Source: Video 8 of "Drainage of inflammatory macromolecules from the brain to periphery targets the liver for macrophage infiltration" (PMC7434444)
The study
The authors microinject bacterial lipopolysaccharide (LPS, an inflammatory stimulus) into the brain tectum of live zebrafish larvae, and use live imaging and gene or cell depletion to test how immune cells in the rest of the body, including the liver region, behave afterwards.

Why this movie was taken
It is part of the work on whether macrophages and neutrophils influence each other. The fish is a double transgenic larva, 4 days post-fertilization, about 3 h after brain-LPS injection. Macrophages are green (mpeg1:GFP) and neutrophils red (lyz:mCherry). Single panel: confocal 3D view of a 33 µm z-stack of the region around the liver, 40x objective, one stack every 2 min for about 1 h. The printed clock (h:mm:ss) runs from 0:00:00 to 1:01:58, counted from the start of imaging. The axes on the frame give a field about 318 µm wide. A dashed line labelled "Liver" outlines the liver in the first frame; it is absent from the last.

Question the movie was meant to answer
Where are macrophages and neutrophils relative to the liver during this hour, how does each move, and do they meet?

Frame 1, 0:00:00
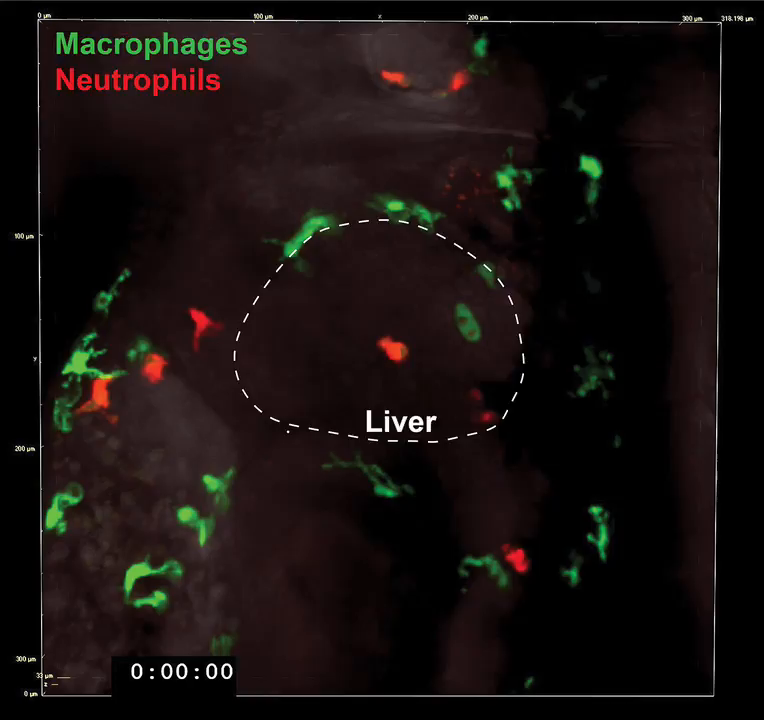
At 4 days post-fertilization, a zebrafish larva relies on innate immunity, and its two main mobile phagocytes are labelled here. Macrophages (mpeg1:GFP) typically survey tissue with branched processes and engulf debris and microbes, while neutrophils (lyz:mCherry) usually crawl faster and join inflammatory sites early. LPS went into the brain tectum about 3 h ago, so any response around the liver would need a link from brain to periphery, perhaps circulating cytokines or LPS that has drained into the blood. The experiment asks whether the two cell types come to the liver and influence each other there.

Most macrophages lie outside the liver, but elongated ones already hug its margin, and one smooth, oval GFP-positive cell with dark, possibly vacuolar, spaces lies within the outline. A compact neutrophil sits near the liver's centre, with weaker mCherry signal at its edge. Beside the liver, a three-pronged neutrophil looks like a crawling cell, and another abuts a branched macrophage; a second such pair lies beyond the opposite end of the liver. Because the view compresses 33 µm of depth, neither contact nor residence inside the liver is certain. Without earlier frames or an uninjected control, this distribution cannot yet be called recruitment.

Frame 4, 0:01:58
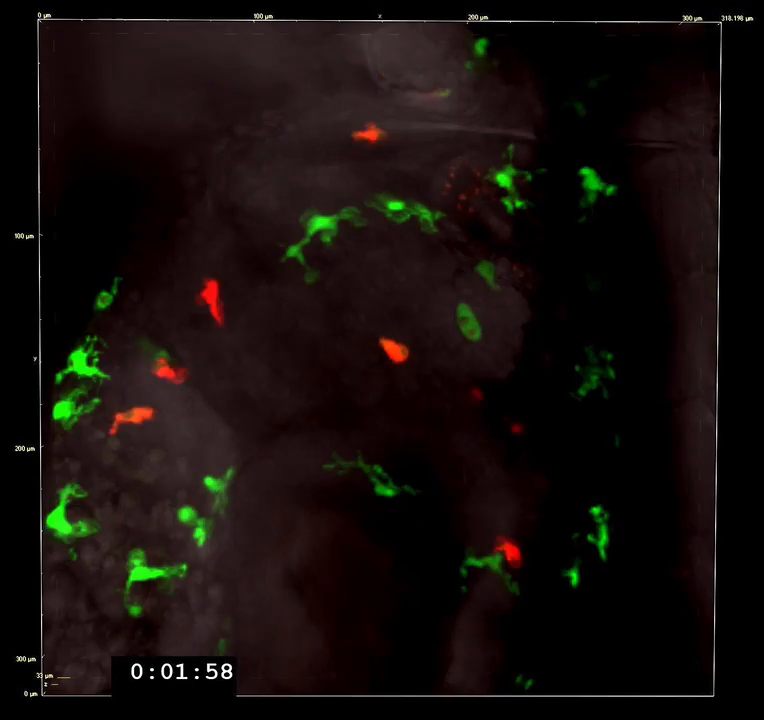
Neutrophils are relocating within one 2-min interval, whereas most macrophages hold their ground and reshape their processes. The neutrophil abutting the branched macrophage beside the liver has moved nearly 20 µm away, so any contact there was brief or only apparent in projection. The three-pronged neutrophil has drawn into a slender, polarised body about 13 µm away, moving along the liver rather than clearly into it. This suits amoeboid crawling, probably driven by actin protrusion in front and myosin contraction behind. The two neutrophils farther above the liver have left their positions; one now nearby may be one of them, but a 2-min gap cannot prove its identity.

The central neutrophil changes shape but stays put, and the neutrophil-macrophage pair beyond the liver's opposite end still touches in projection. A macrophage at the liver margin has turned from a rod into a branched cell with arms along the edge, consistent with local probing. The oval GFP-positive cell is unchanged.

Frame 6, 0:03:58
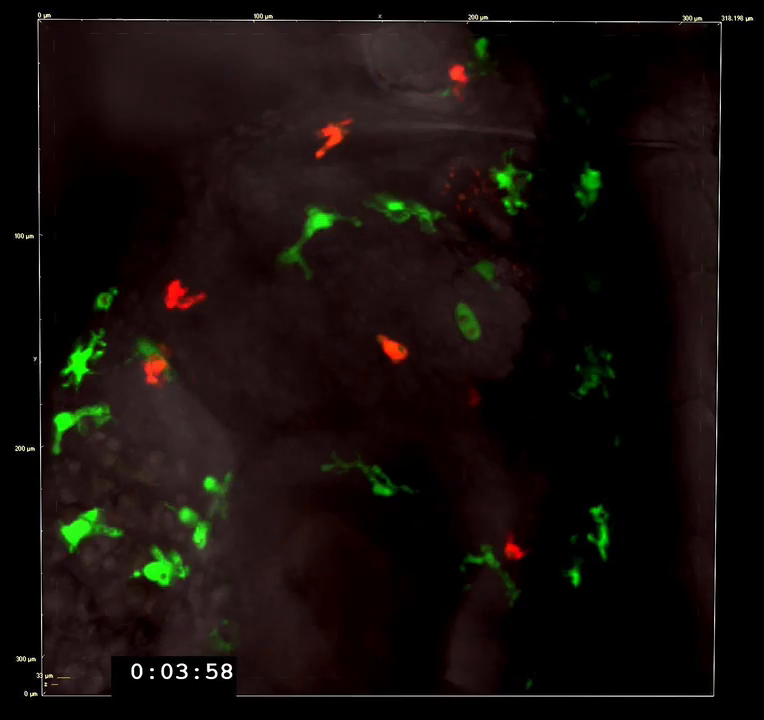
Neutrophils keep patrolling quickly while macrophages remodel largely in place. The slender neutrophil beside the liver has moved about 15 µm farther from the central neutrophil and widened into a forked cell, so its path still gives no sign of entry into the liver. Another above the liver has moved about 17 µm and also forked. These net speeds of 7-8 µm/min fit amoeboid crawling, and the forks are probably competing pseudopods. A neutrophil has appeared near the uppermost macrophage, perhaps from another depth.

Next to the liver, one neutrophil now overlaps a dim macrophage more fully, while its neighbour has vanished. That neighbour may have joined the overlap or left the imaged volume. At the liver's opposite end, the neutrophil rounds up and its apparent contact loosens.

Away from the liver, one macrophage trades long arms for a compact body with a dark spot, possibly a vacuole or the nucleus, and another extends two arms. The central neutrophil and oval GFP-positive cell stay put.

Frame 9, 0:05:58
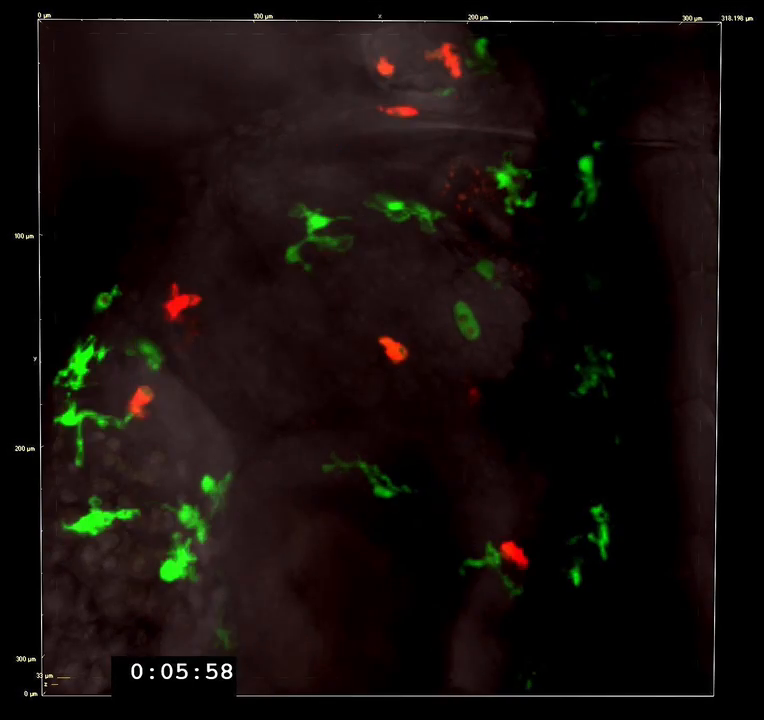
The neutrophil that overlapped the dim macrophage beside the liver has left it behind, moving about 17 µm, so their association was brief and the macrophage neither held nor followed it. This neutrophil now lies at the tip of another macrophage's arm, which has lengthened by roughly 10 µm. The arm may be probing toward it, but chance extension or overlap in depth is equally possible. Beyond the liver's opposite end, the rounded neutrophil has spread and again abuts its macrophage, suggesting repeated touching rather than engulfment.

Neutrophils also switch between crawling and pausing: the forked cell beside the liver reshapes its protrusions with little displacement. Above the liver three neutrophils replace two, so at least one probably entered the imaged volume, and individual identities there are uncertain.

The branched macrophage at the liver margin redirects an arm along the edge, while others away from the liver elongate or round up. The central neutrophil and oval GFP-positive cell remain in place.

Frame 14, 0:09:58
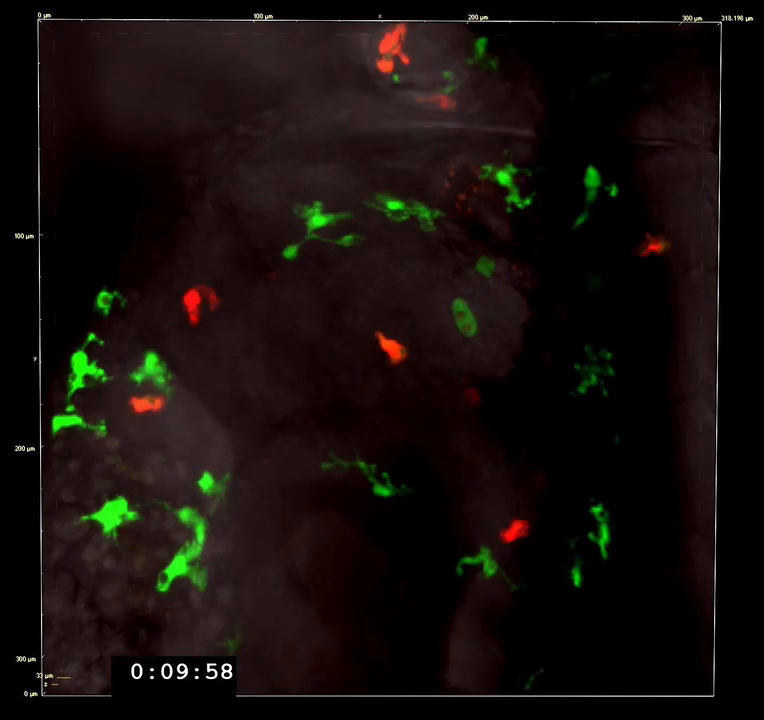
The macrophage arm that might have been probing the neutrophil beside the liver did not keep hold of it. By 0:07:58 the arm had withdrawn and the neutrophil had shifted about 10 µm away, so any contact was transient and both cells helped end it. The neutrophil then edged part of the way back without meeting the arm again. The dim macrophage left behind earlier has since stretched, then branched, and now nearly abuts this neutrophil. This qualifies the earlier note that it did not follow, though it may simply be rising into clearer view. Beyond the liver's opposite end, contact persisted to 0:07:58, then the neutrophil crawled off and its macrophage stayed. Encounters can thus end from either side, with no sign of engulfment.

A small neutrophil signal appeared beside a macrophage away from the liver, and two minutes later a neutrophil lay about 50 µm farther on. One cell would need roughly 25 µm/min, so two cells are plausible. The formerly forked neutrophil edged about 10 µm toward the liver. Macrophages near the yolk contracted or elongated, one forming a ring-like tip, perhaps a vacuole or an engulfing cup. The central neutrophil and oval GFP-positive cell remain in place.

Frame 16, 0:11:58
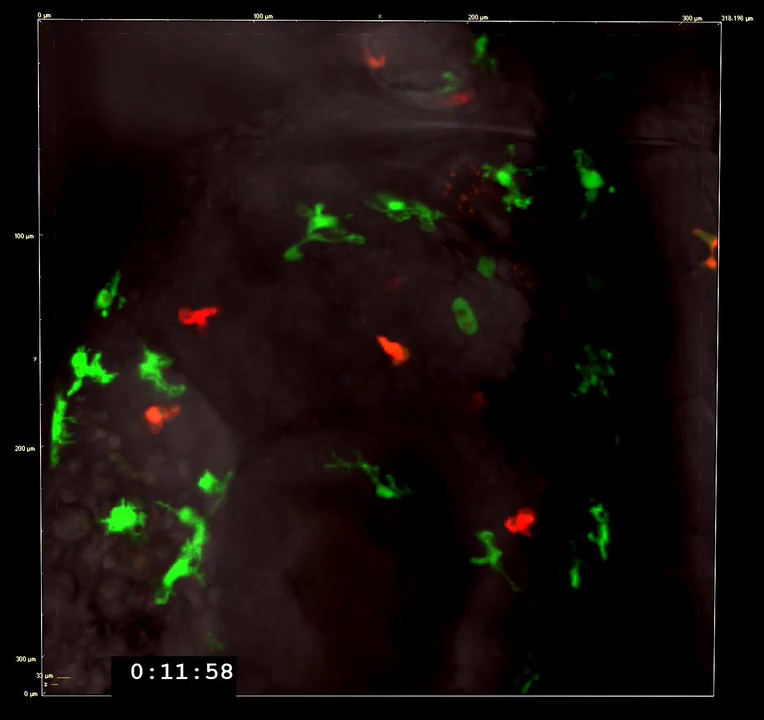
Neutrophils and macrophages again drift apart rather than pair up. Beside the liver, the neutrophil near the once-dim macrophage has crawled about 8 µm away and rounded its body behind fresh protrusions. The macrophage extends an arm along the tissue edge but its body stays, so the near-contact did not become pursuit.

Away from the liver, a neutrophil now sits at the far edge of the field, about 26 µm beyond the last one seen there. If it is the same cell, it moved at about 13 µm/min, which makes the earlier 50 µm jump by one cell somewhat more plausible. Above the liver, most of the neutrophil signal has gone, probably because cells left the imaged depth. The formerly forked neutrophil re-forks after shifting about 7 µm.

By the yolk, one macrophage stretches along the margin while another pulls in its arms. The ring-like tip has lost its crisp outline, and no neutrophil signal was seen inside it, so neutrophil engulfment remains unsupported. The central neutrophil and oval GFP-positive cell stay put.

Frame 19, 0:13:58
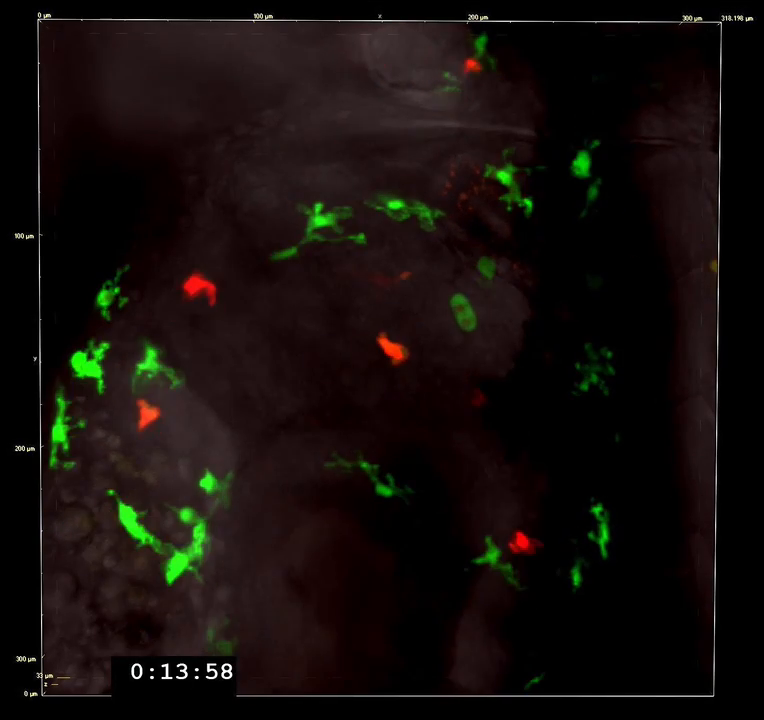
New encounters begin to form while others dissolve. Beyond the liver's opposite end, the neutrophil has crawled about 10 µm back and now lies within about 3 µm of the macrophage, whose body stays in place while its arms reshape. The neutrophil has closed most of the gap, but renewed contact is not clear. Near the uppermost macrophage, a rounded neutrophil now touches it in projection; it is probably the nearer of the two seen there before, having moved about 17 µm.

The re-forked neutrophil crawls about 14 µm away from the macrophages near the yolk. The one near the once-dim macrophage shifts only about 6 µm and becomes triangular; that macrophage sends a thin arm toward it without clear contact. The neutrophil at the far edge has almost left the field.

Over the yolk, a compact macrophage unfolds to about 35 µm and meets its macrophage neighbour, probably exploratory spreading. Near the central neutrophil, a faint mCherry smear sharpens into a streak, possibly a deeper neutrophil elongating. The central neutrophil and oval GFP-positive cell stay put.

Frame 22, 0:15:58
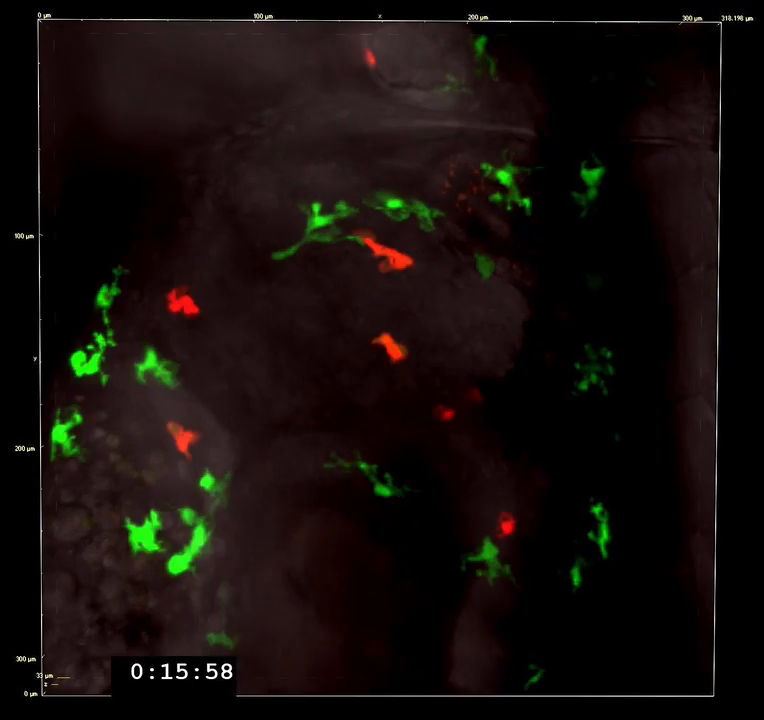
A neutrophil now stands out within the liver region, reaching the tip of an arm from the branched macrophage at the liver margin, at least in projection. It lies about 11 µm from the earlier mCherry streak, which supports a deeper neutrophil rising into view, though arrival by a blood vessel is possible. The arm was already there, so the neutrophil probably made this approach.

The oval GFP-positive cell, unchanged for 14 minutes, has vanished, while the smaller GFP-positive cell beside it remains. Blood flow may have dislodged it from a liver sinusoid, but departure from the imaged depth or lysis would look the same.

Other encounters change. The triangular neutrophil crawls about 19 µm from the once-dim macrophage, which withdraws its thin arm. Beyond the liver's opposite end, the neutrophil shifts about 11 µm and rounds up, yet stays within about 3 µm of its macrophage, so it has moved around this neighbour rather than away from it. The neutrophil beside the uppermost macrophage is gone; one about 48 µm away may be another cell. Over the yolk, the spread macrophage contracts and loses its neighbour, consistent with exploratory spreading.

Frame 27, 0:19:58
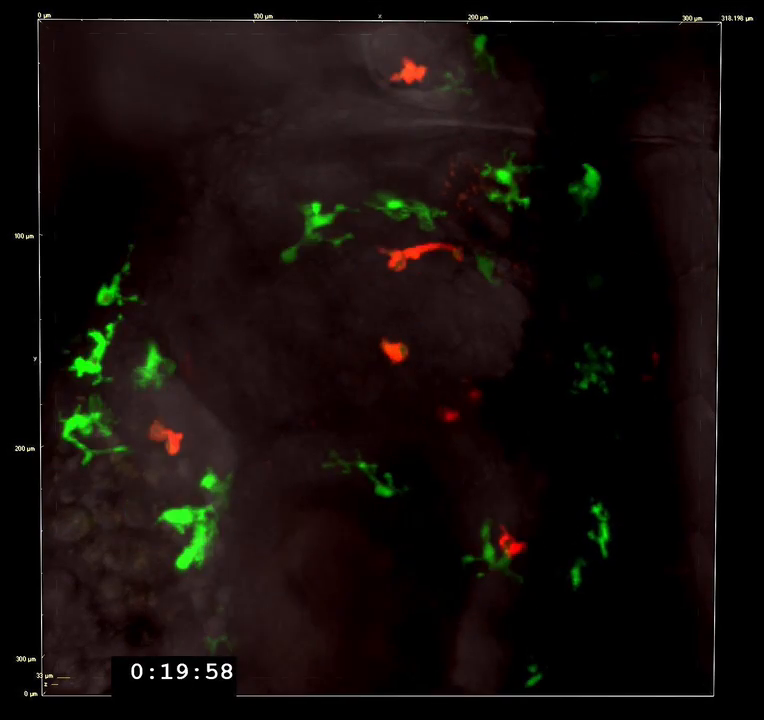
The neutrophil in the liver region reverses direction instead of engaging the macrophage arm it had reached. By 0:17:58 it has gathered itself and pushed protrusions the opposite way. By 0:19:58 it has stretched to about 40 µm, its leading tip approaching the remaining small GFP-positive cell without clear contact. The bulky rear and thin front suggest squeezing through a narrow path, perhaps a sinusoid or tissue cleft. The macrophage meanwhile shortens its arm, so both cells help end the encounter.

Beyond the liver's opposite end, the neutrophil returns about 9 µm and again touches its macrophage, now in their third apparent contact, so repeated brief touching fits better than capture. The re-forked neutrophil beside the liver crawls about 16 µm toward the once-dim macrophage by 0:17:58, already dimmer, then fades almost completely beside it, probably moving deeper, since mCherry would not be lost so quickly. The formerly triangular neutrophil over the yolk stays in view and drifts only about 10 µm.

Over the yolk, the compact macrophage reaches its neighbour again, but this time draws its body about 15 µm toward it, showing that macrophages here can relocate. The central neutrophil stays put, and the oval GFP-positive cell has not returned.

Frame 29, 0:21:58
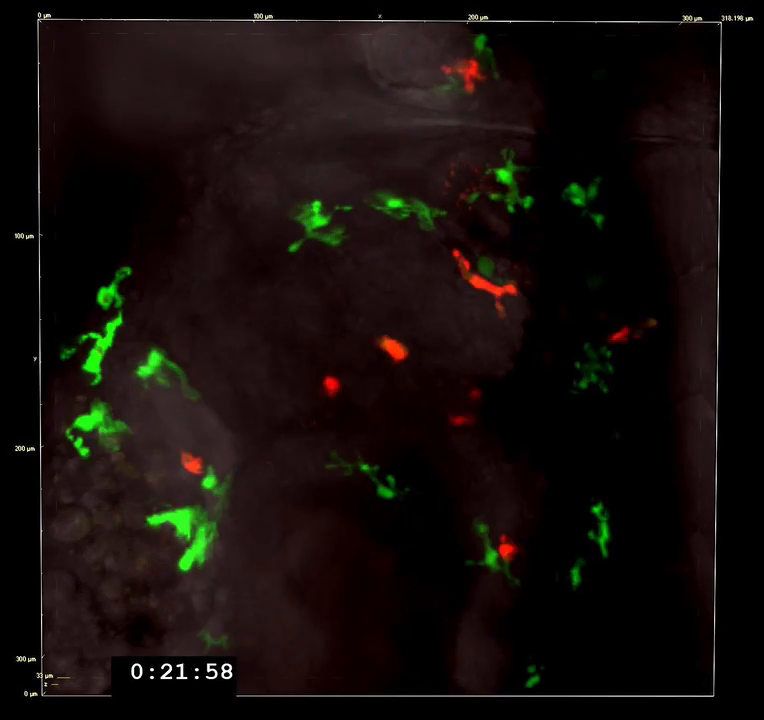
The neutrophil in the liver region makes one of the fastest runs so far, advancing about 31 µm (roughly 15 µm/min) so that its rear now sits near where its leading tip was. It curves past the small GFP-positive cell, which becomes rounder, and then forks near the liver's edge. Its slender body suits a confined path, with the fork perhaps testing exits. The GFP-positive cell was probably bypassed rather than targeted, and its rounding may be incidental.

Other neutrophils approach macrophages. The one above the liver crawls about 26 µm to overlap the uppermost macrophage, and another covers about 17 µm to near a small macrophage by the yolk. Beyond the liver's opposite end, the third contact persists while the neutrophil rounds.

The once-dim macrophage sends a long arm to where a neutrophil had faded, but no mCherry remains there. A round neutrophil appears about 33 µm from the stationary central one, from another depth or the circulation.

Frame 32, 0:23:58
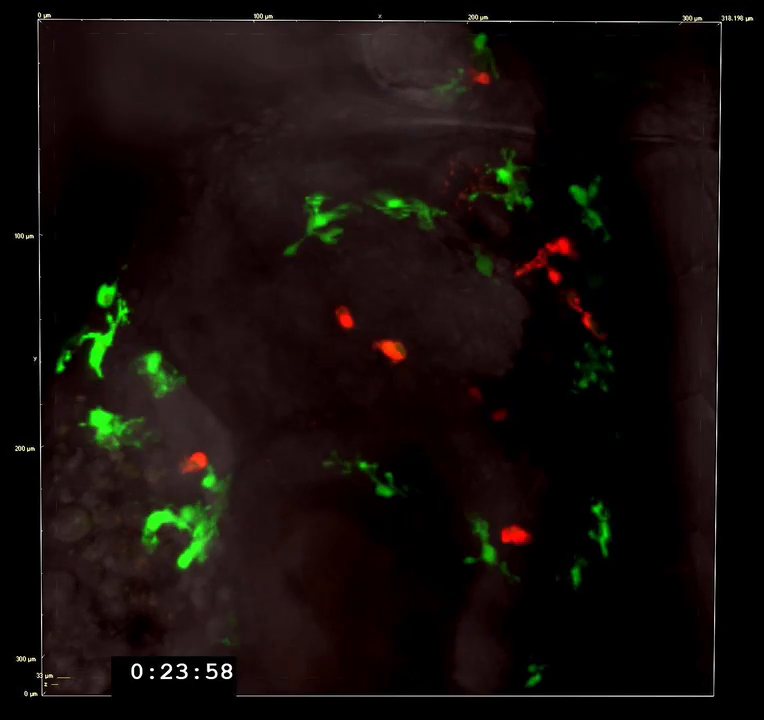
The neutrophil in the liver region appears to leave it. Its body has shifted about 28 µm (14 µm/min) past the liver's edge, its rear now near its former leading tip and a bulky front pointing away. This fits the earlier idea that its fork was testing exits, and it argues against stable residence or attraction to the small GFP-positive cell, which has turned teardrop-shaped. A second, beaded mCherry streak ends nearby. It is probably the neutrophil previously about 20 µm farther out, so the two may be converging, though one alignment is not evidence of signalling.

The round neutrophil is gone, and an oval one lies about 32 µm away, closer to the stationary central neutrophil. If it is the same cell, it crawled fast or was carried by blood.

Beyond the liver's opposite end, the third contact ends as the neutrophil moves about 7 µm off. The once-dim macrophage withdraws its arm, while a yolk macrophage curves into an arch without a neutrophil inside. The neutrophil near the small yolk macrophage barely moves.

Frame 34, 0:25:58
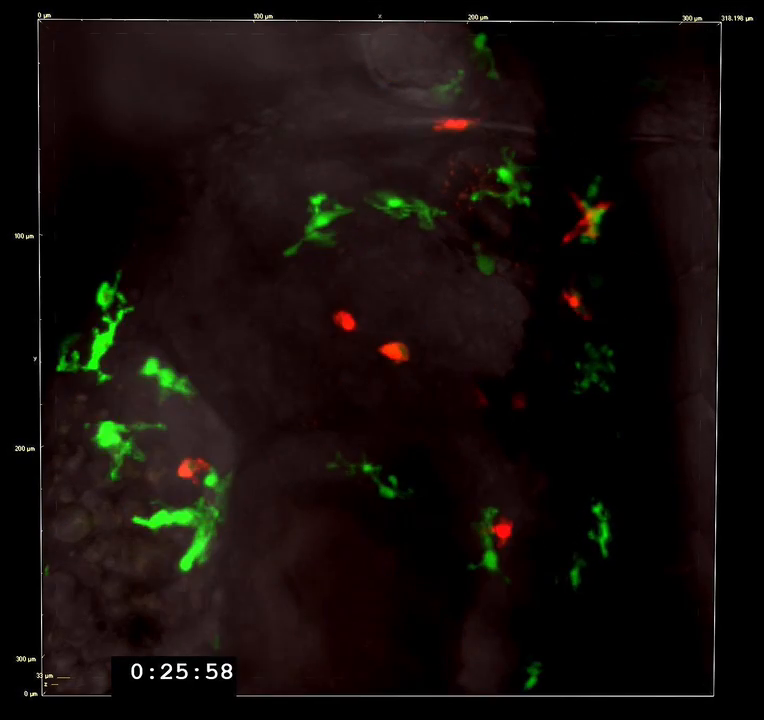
The neutrophil that left the liver now runs straight onto a macrophage. It covers about 26 µm (13 µm/min) in the direction its front was pointing, then spreads arms across a macrophage that had hardly moved, so the neutrophil made the approach. Their signals overlap, but the neutrophil's splayed arms suggest crawling over, or passing at another depth, rather than being engulfed. The beaded neutrophil shortens in place instead of following, which weakens the idea that the two were converging.

Beyond the liver's opposite end, the neutrophil returns about 6 µm to its macrophage for a fourth apparent contact. The neutrophil by the uppermost macrophage has gone; one about 25 µm away, probably the same cell, is stretched along a tissue boundary that may guide it. The oval neutrophil in the liver stays put, so it has apparently arrested near the central one.

Over the yolk, the arched macrophage straightens into a long arm, making an engulfing cup unlikely, while the neutrophil spreads toward its small macrophage neighbour.

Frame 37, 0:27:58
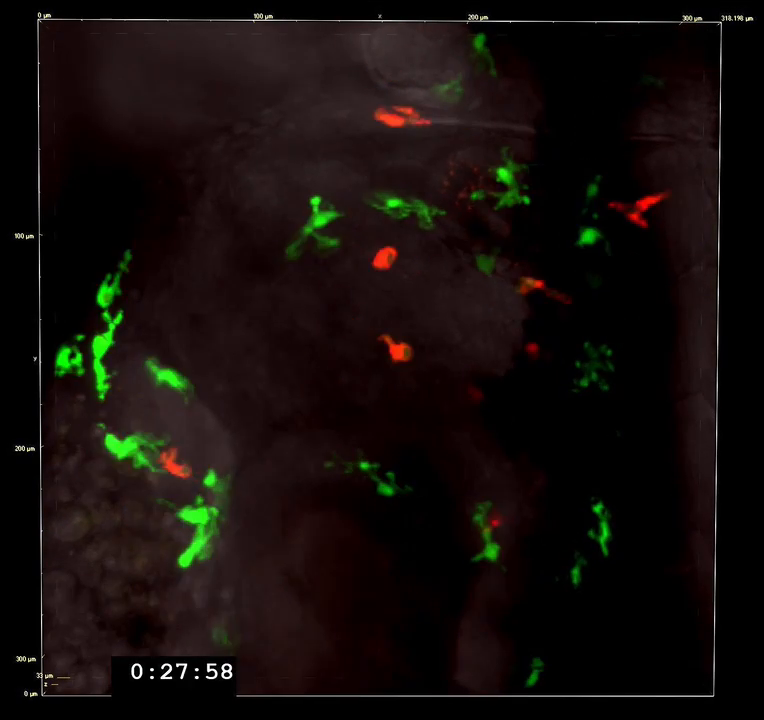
Neutrophils keep making contacts and leaving them. The one sprawled over the macrophage crawls off about 25 µm away from the liver, trailing forked arms, while the macrophage reappears intact, so the overlap was a passing encounter, not engulfment. The beaded neutrophil moves the other way, stretching about 20 µm to the liver's edge where the first one left. Opposite traffic there hints at a shared path, but not at a common attractant.

The earlier note called the oval neutrophil arrested; if the same cell now lies about 35 µm off, nearer the liver margin, it only paused. The central neutrophil extends a short protrusion without relocating. The neutrophil on the tissue boundary advances about 24 µm along it, supporting guidance by that surface.

Over the yolk, a neutrophil leaves its small macrophage neighbour and meets another whose arms have swung toward it, so both probably contributed. Beyond the liver's opposite end, the neutrophil shrinks to a spot against its macrophage, probably slipping out of depth; uptake of a fragment is less likely but not excluded.

